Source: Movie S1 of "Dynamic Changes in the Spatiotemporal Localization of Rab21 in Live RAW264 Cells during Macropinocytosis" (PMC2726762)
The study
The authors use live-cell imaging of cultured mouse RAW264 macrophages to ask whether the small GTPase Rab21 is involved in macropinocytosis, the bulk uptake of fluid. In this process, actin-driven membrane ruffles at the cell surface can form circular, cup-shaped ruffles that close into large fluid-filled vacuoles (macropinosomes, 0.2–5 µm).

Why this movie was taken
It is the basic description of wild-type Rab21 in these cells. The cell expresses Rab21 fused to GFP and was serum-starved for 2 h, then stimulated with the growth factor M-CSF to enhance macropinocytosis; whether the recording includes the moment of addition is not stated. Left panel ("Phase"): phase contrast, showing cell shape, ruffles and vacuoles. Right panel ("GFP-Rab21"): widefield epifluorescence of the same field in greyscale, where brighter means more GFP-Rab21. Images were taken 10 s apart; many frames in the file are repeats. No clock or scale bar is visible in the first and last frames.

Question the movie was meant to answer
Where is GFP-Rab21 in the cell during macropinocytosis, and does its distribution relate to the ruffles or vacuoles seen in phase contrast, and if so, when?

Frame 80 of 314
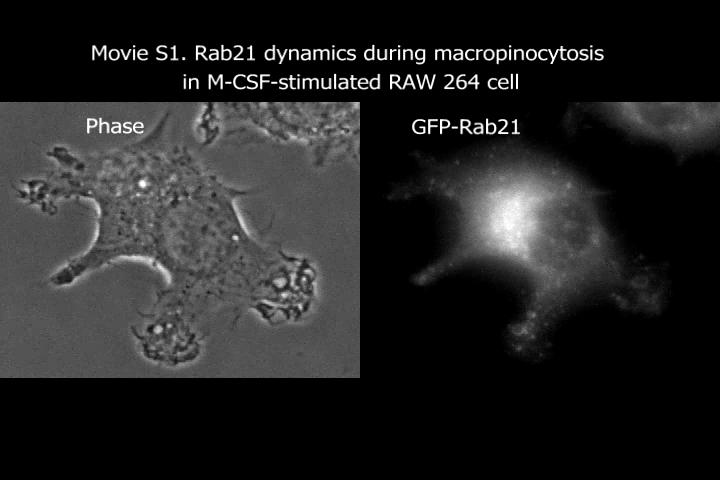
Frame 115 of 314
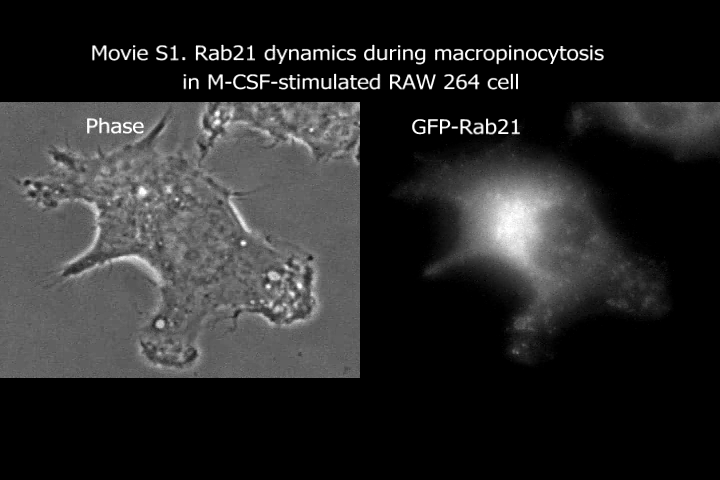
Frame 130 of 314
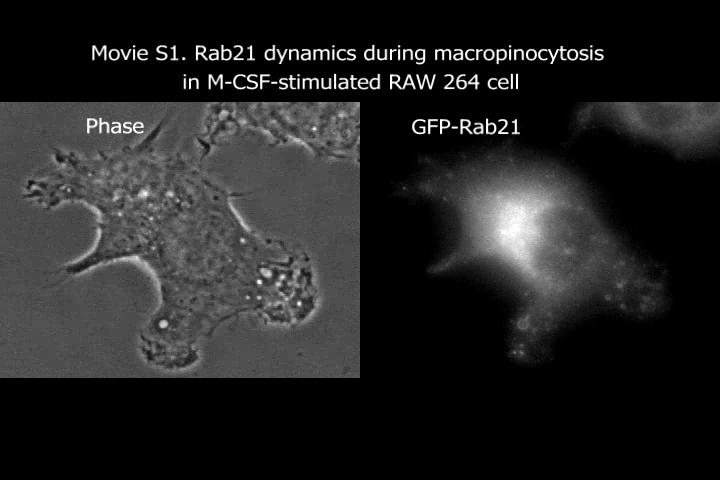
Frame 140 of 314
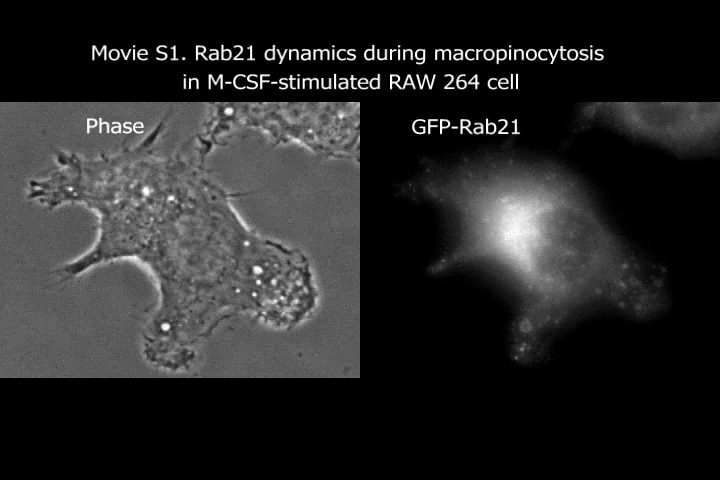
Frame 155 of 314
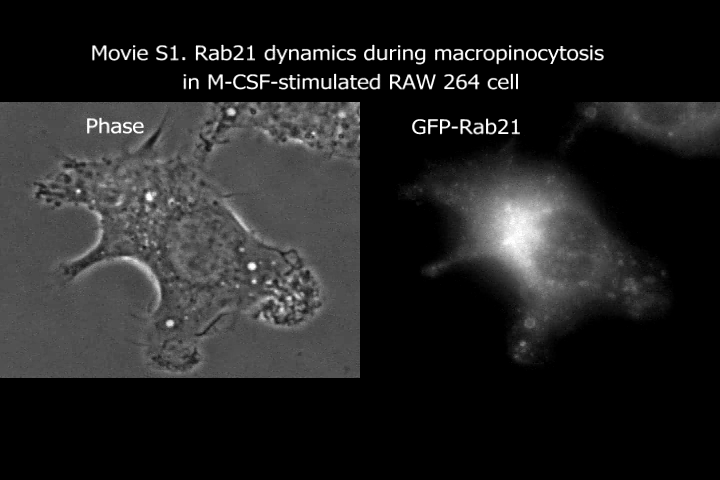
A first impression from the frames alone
One macropinosome loses Rab21 at full size and shrinks afterwards, while others shrink while coated. Seen: the large vacuole carries a Rab21 ring from about frame 57 to 105 and then appears as a dim gap in the Rab21 image while still large and phase-bright. It becomes compact and moves inward only later (about frames 130-161). The lower-lobe vacuole and the two second-cohort vacuoles do the reverse, shrinking under a clear ring and losing it afterwards. Smaller rings beside the bare vacuole stay visible at frames 126-130, so defocus alone does not explain the early loss. Inference: Rab21 removal and volume loss are separately controlled, so Rab21 is not a simple readout of size or membrane tension. Established: macropinosome shrinkage in macrophages depends on ion and water exit.

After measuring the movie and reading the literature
One vacuole sheds Rab21 before it becomes compact
Of five drinking vacuoles followed in one macrophage, one lost its coat of the protein Rab21 at nearly full size and became compact only afterwards, while the other four had already shrunk to about half to two thirds of their outline when the coat went.

Macrophages swallow fluid into large vacuoles that deflate as ions and water leave, and that exchange surface Rab proteins as they mature. The question was whether one vacuole loses Rab21 before it shrinks while its neighbours do the opposite.

The decisive tests cannot be run here: 3D volume, a Rab7 marker on this vacuole, and blocked ion exit. The one candidate repeat, a large vacuole in S2, looks bare while still large, but its ring did not exceed a positional control.

Within this movie the observation holds, for 1 vacuole of 5 in 1 cell. The large vacuole of the lower-right lobe is tracked continuously from frame 57 to 162 at 10 s steps, so the later compact vacuole is the same one. Its fitted coat was 10-15 grey levels at frames 57-97 and 1-6, inside background, at frames 107-132, while its outline stayed near 74 pixels; the outline reached 42 only at frame 157. Raw frames show the ring fading between 97 and 112. Coat loss came at 0.93 of peak area, against 0.44, 0.54, 0.65 and 0.48 in the others. Of those four, two are firm; one loses some coat while shrinking, and one often fails to exceed its crowded surroundings.

Focus is not a sufficient explanation. Fluorescence softened by about 20% during the loss, but the lower-lobe vacuole kept its coat and the bare one stayed bare after recovery. A height change of this vacuole alone is not excluded.

'Shrinks' needs care. As the outline contracted the vacuole brightened, and the product fell only about 15% by frame 157 before falling much further. The early compaction may be largely rounding, so the safe wording is that the coat left before the vacuole became compact.

No other movie gives a firm repeat (0 of 5). S6 lost Rab21 at about two thirds of peak area and kept contracting; S5 went the other way, contracting mostly while coated. S4 and S7 could not be measured.

The reading kept is that coat loss and compaction overlap without one fixed order. Separate control is untested. A Rab21 mass touching the vacuole at frames 92-102 leaves transfer open.

The paper reports transient Rab21 and its loss around Rab7 arrival; Figure 1A boxes only the lower-lobe vacuole, and sizes are not followed. PMC9203271 places macrophage shrinkage alongside Rab5-to-Rab7 exchange. What is left as new is the per-vacuole order alone, which searches did not find: a modest addition to a known sequence.

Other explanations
1. Rounding instead of volume loss (about 40% as a main part of the f127-157 compaction): area x peak drops only about 15%. It weakens 'shrinks', not 'coat lost before compaction'. The later fall of area x peak suggests real loss while bare, but phase brightness is not a volume measure.
2. Focus or haze hides V1's ring (about 15%): the panel softens about 20% at f92-122 and V1 moves into haze (surround from about 21 to 50-60). Against: V3 keeps its shell; V1 stays bare after recovery; V2 shows 39 in haze of 65-69. A height change of V1 alone is not excluded.
3. Coat handed to a neighbour by budding or fusion (about 20%): a bright Rab21 mass touches V1's lower side at f92-102 beside a small phase-bright vesicle; S7 has a Rab21 patch beside its vacuole that outlasts the ring. Suggestive only.
4. Different vacuole age: V1's closure time is unknown. Its coat is seen for about 80-90 s (f57 to f97-102); V3's is above control for about 170 s (f102-187). Not excluded.
5. Misidentified vacuole (about 3%): continuous 10 s track.
6. Compression artefact (about 3%): f97 and f122 are blocky, but the loss spans several independent images.

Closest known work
Nearest opened: PMC2726762 (source): same cell, same transient Rab21; no size axis, no vacuole-to-vacuole comparison.
PMC9203271 (passages opened): macrophage macropinosome shrinkage after M-CSF needs Na+ exit by TPCs and Cl- exit by ASOR/TMEM206; vacuoles are Rab5-positive at 4 min and Rab7-positive by 7 min, volume followed 5-15 min. Same: shrinkage overlaps Rab exchange. Differs: no Rab21 and no per-vacuole order of Rab loss against volume in the passages read.
Abstract only: PMC9630563 (ion channels in macropinosome resolution), PMC8980073 (Rab5-to-Rab7 exchange in Dictyostelium), PMC3335809 (transient Rab20 on RAW264 phagosomes).
Left as new: only the per-vacuole order of Rab21 loss and compaction, with 1 of 5 early. Five searches (28, 29, 30, 31, 38) found no paper on this.

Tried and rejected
A check crashed because a check's save failed; the analysis was rerun as a check. A check's ring measure is disturbed by bright neighbours, so a robust shell fit with off-vacuole controls was added. S7: phase segmentation unstable (areas 401-2175), no area claimed. S4: Rab21 signal too noisy. S2 small vacuole: coated as area fell from about 170 to 100, track lost after f132, not counted. S2 large vacuole: tested against a positional null and did not exceed it, so not a repeat. Absolute volume not estimated, because phase brightness clips and display scaling varies. The first version of this report gave V1's coated time as 45 s; that was an arithmetic error, and it is about 80-90 s.

